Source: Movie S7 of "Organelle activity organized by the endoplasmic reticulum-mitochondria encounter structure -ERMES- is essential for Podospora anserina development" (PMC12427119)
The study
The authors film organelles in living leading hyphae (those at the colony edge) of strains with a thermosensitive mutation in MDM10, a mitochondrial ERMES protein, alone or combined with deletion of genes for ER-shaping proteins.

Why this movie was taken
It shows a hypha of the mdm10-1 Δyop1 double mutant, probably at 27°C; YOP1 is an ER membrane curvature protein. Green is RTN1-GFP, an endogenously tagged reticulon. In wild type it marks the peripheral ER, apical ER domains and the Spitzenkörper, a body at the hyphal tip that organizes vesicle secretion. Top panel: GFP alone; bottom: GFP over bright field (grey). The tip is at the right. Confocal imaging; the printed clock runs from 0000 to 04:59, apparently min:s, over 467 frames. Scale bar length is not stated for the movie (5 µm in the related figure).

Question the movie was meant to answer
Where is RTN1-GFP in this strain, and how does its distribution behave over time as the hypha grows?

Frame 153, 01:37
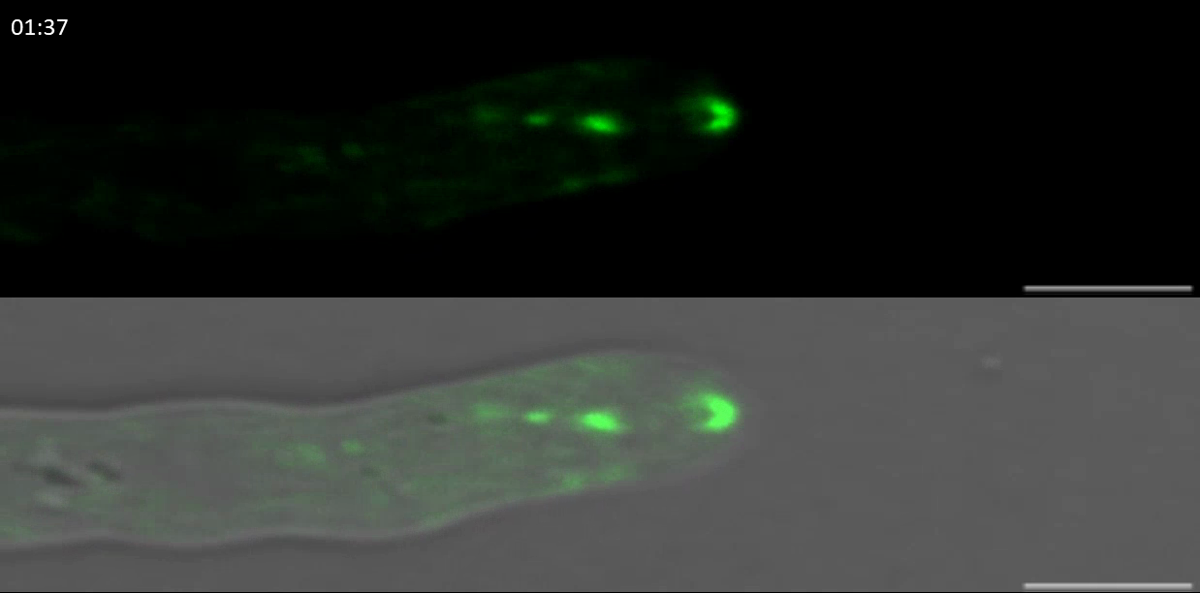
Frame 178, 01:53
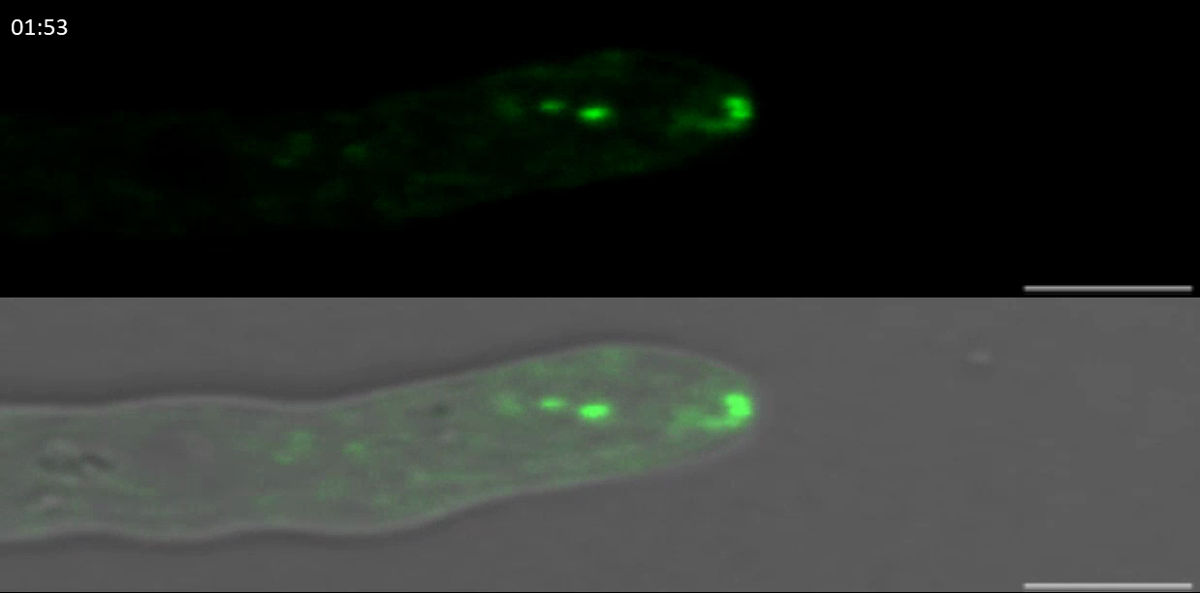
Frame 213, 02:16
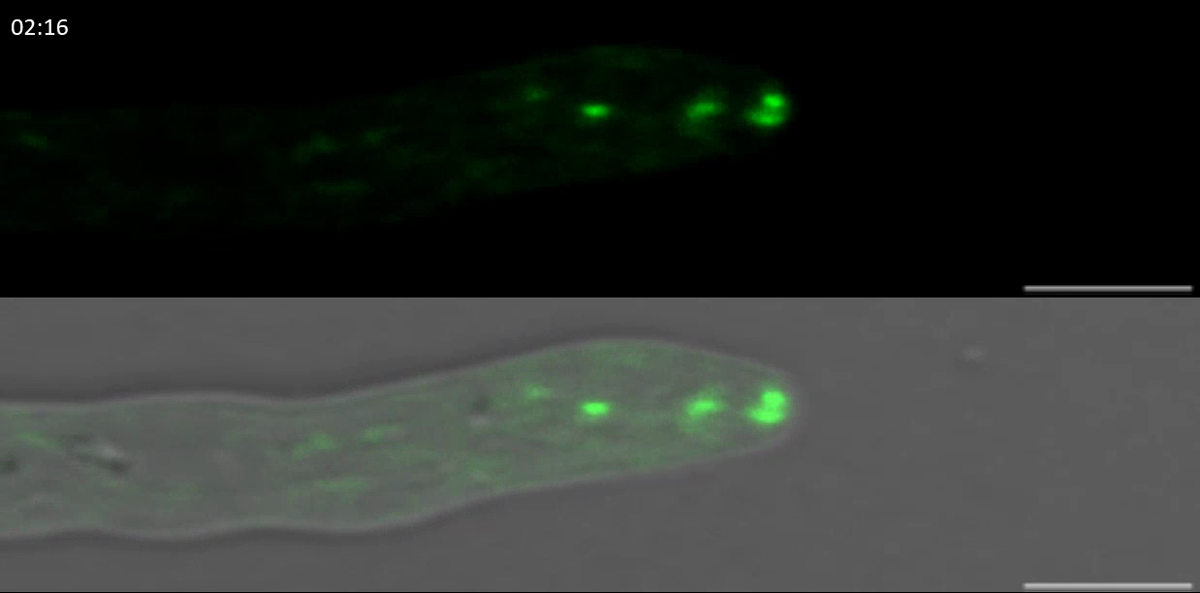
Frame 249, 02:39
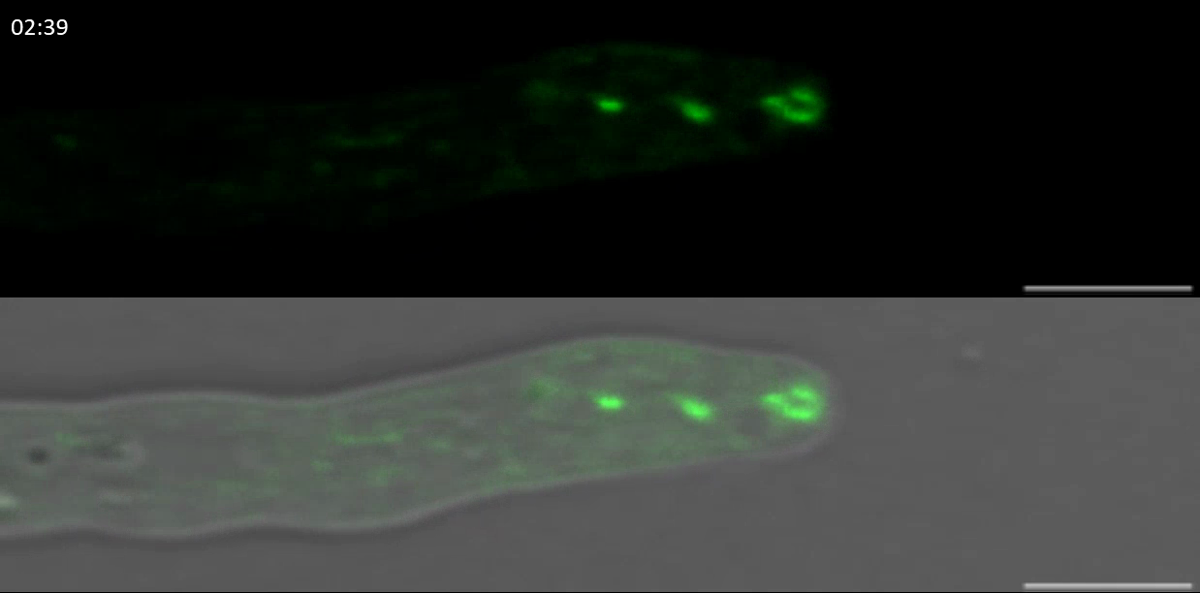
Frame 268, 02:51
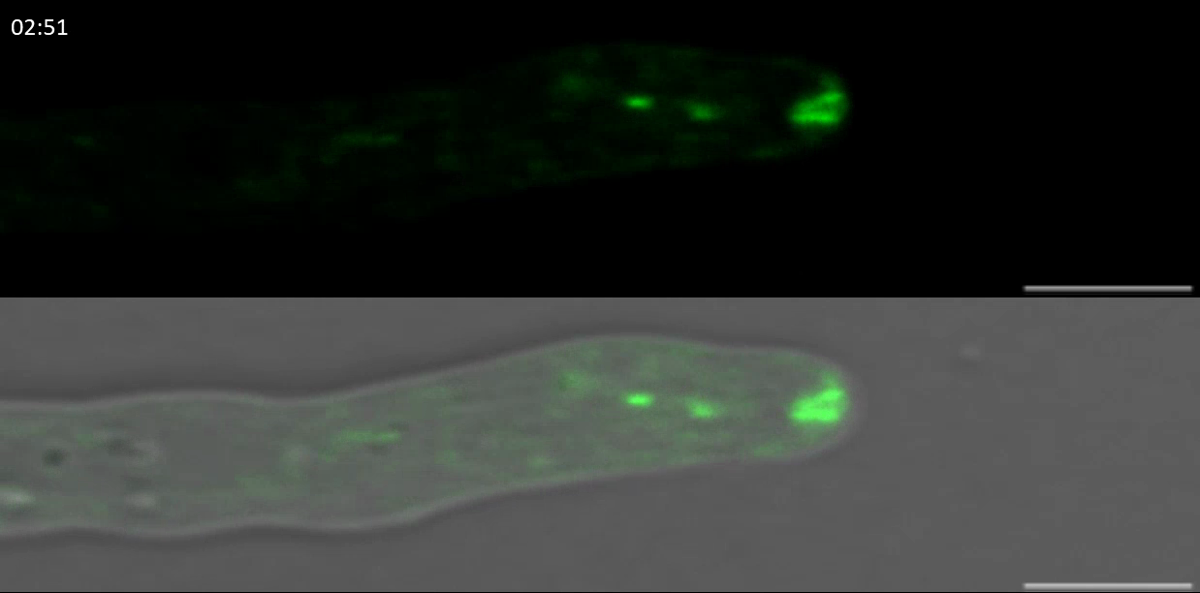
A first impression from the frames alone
RTN1 membrane repeatedly forms a cup or closed ring around an RTN1-poor core, the reverse of the wild-type layout. Seen: the cap becomes a rearward-opening cup at about 01:31-01:42, nearly a closed ring at 02:31-02:43, a cup then tailed ring at 03:36-03:50, and a C-shape at 04:42. In between it fills in as a wedge or splits into bars. Known (background literature cited in the notes): wild-type RTN1 is a compact spot in the Spitzenkörper core, inside an FM4-64 ring. Inference: without YOP1 (with or without the MDM10 defect) the ER may be displaced outward and wrap a vesicle- or ribosome-rich core, so the core and shell change places while growth continues. A hollow cup rotating through the optical section could mimic the opening and closing, but would still be a hollow cup rather than a spot.

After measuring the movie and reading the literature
ER cap at fungal tip opens into loops
In one growing fungal tip, probably lacking one membrane-shaping protein and with a second protein impaired, the bright ER patch that is normally a solid spot opened into cups and, twice, into a brief closed loop about 1 µm across, which looks like strands of membrane curling together but could also be a hollow shell.

The test that would settle the reversal, FM4-64 or a vesicle marker in fast volumes, cannot be run on this one-colour, one-plane movie of one hypha.

What is seen is clear. In wild-type Podospora, RTN1 is a compact punctum in the Spitzenkörper core inside an FM4-64 ring (PMC8546617). In the probable wild-type movie the spot looks solid, with 0/180 sampled frames passing a ray test that requires a bright rim round a dark centre; saturation in 63 of these could hide a gap. In the main movie 62/234 sampled frames pass as cups, and a two-arm gap occurs in 64% of frames. Saturation affects only 8/234. Complete loops are rare: 4/234 sampled frames, in two episodes near 233-257 and 349-361. At frame 358 the centre is 0.19 of maximum against a median rim of 0.56. A stricter hole test sustained no ring, so closure is weak and brief. The tip grows equally fast with and without a cup (2.68 and 2.75 µm/min, assuming a 5 µm bar).

How the loops form favours strands. In both episodes the upper arm bends down behind to meet the lower, leaving a rear tail. In the second, a bright segment first leaves the cap and the loop later reopens. This is inference from a single plane; a hollow shell changing shape could look similar. The authors already report RTN1 strands leaving the Spitzenkörper backwards or beneath the surface in Δyop1, more profusely in the double mutant, and Fig. 5D-E shows forked or notched caps. They do not describe cups, loops or a dark centre in any passage read, and Figs S1 and S2 concern other markers.

Specificity is limited. The probable Δyop1 hypha makes open cups late in its movie, 0/234 closed, but 124/234 sampled frames saturate. The probable mdm10-1 hypha passes the same cup test in 52/163 frames and the closed test in 4/163, because RTN1 lines a wider, cavity-filled dome. So hollow apical RTN1 is not unique to loss of YOP1; the compact form, by eye and by arm spacing (21 against 36 px), was seen in two of two hyphae probably lacking YOP1. That is too few to assign cause.

I conclude that the shape is real and unlike this wild-type hypha. Curling strands from an overloaded Spitzenkörper are the likeliest reading (about 65%). Core and shell changing places is possible but untested (about 13-15%). New beyond print: the cup geometry and two loop closures.

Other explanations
(1) Core-shell swap, RTN1 wrapping an RTN1-poor core (about 15%). For: loop about 1 µm, dark centre, growth unaffected by cup state; wild-type RTN1 is a core punctum within an FM4-64 annulus (PMC8546617). Against: cup/loop shape changes within seconds and closes in only two episodes; no marker of core or annulus; bright field uninformative.
(2) A stable hollow cup turning through the plane (about 10%). For: same appearance in one plane. Against: arms change independently and a segment leaves.
(3) Not specific to YOP1 loss: normal or mdm10-type tip ER seen at other brightness (about 8%). For: probable mdm10-1 also has hollow apical RTN1 and passes the tests (52/163), and wild-type saturation (63/180) could hide a gap. Against: mdm10-1 cavities are wider (36 against 21 px); unsaturated wild-type frames still show a solid spot, 0/180 by the rim test.
(4) Saturation, focus or compression artefact (about 2%). Against: 8/234 saturated frames, shapes persist over many frames.

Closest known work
Nearest: PMC12427119 (opened), same movie: RTN1 strands from an RTN1-rich Spitzenkörper already reported. Left as new: cup geometry, the dark centre and two loop closures.
PMC8546617 (opened in part): wild-type RTN1 is a discrete Spitzenkörper-core punctum inside annular FM4-64; Δyop1 loses apical ER domains (ER-GFP). Passages read do not show RTN1 in Δyop1. It supports the baseline, not the reversal.
PMC12704382 (passages): Botrytis secretory vesicles as spheroid or time-projected crescent; different marker.
PMC3691152 (passages): Aspergillus cortical ER strands do not invade the tip dome; differs from RTN1 here.
PMC7389182 (passages): Neurospora Spitzenkörper core and outer layer; no reticulon ring in passages read.

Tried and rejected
Enclosed-hole threshold test: fails to sustain rings in the main movie while scoring some in mdm10-1, so it opposes a specific-ring claim and is reported. Two-arm score: not specific (mdm10-1 86%). Ray test without a rim requirement: false positives, 12/180 in wild type against 5/234 in the main movie; only the rim >0.5 version separates wild type (0/180). Growth against cup state: no relation (r = -0.09). Three-prong evidence downgraded (6/467). My earlier statement that closed loops were seen only in the double mutant was dropped: mdm10-1 passes 4/163. Bright-field core search: uninformative.

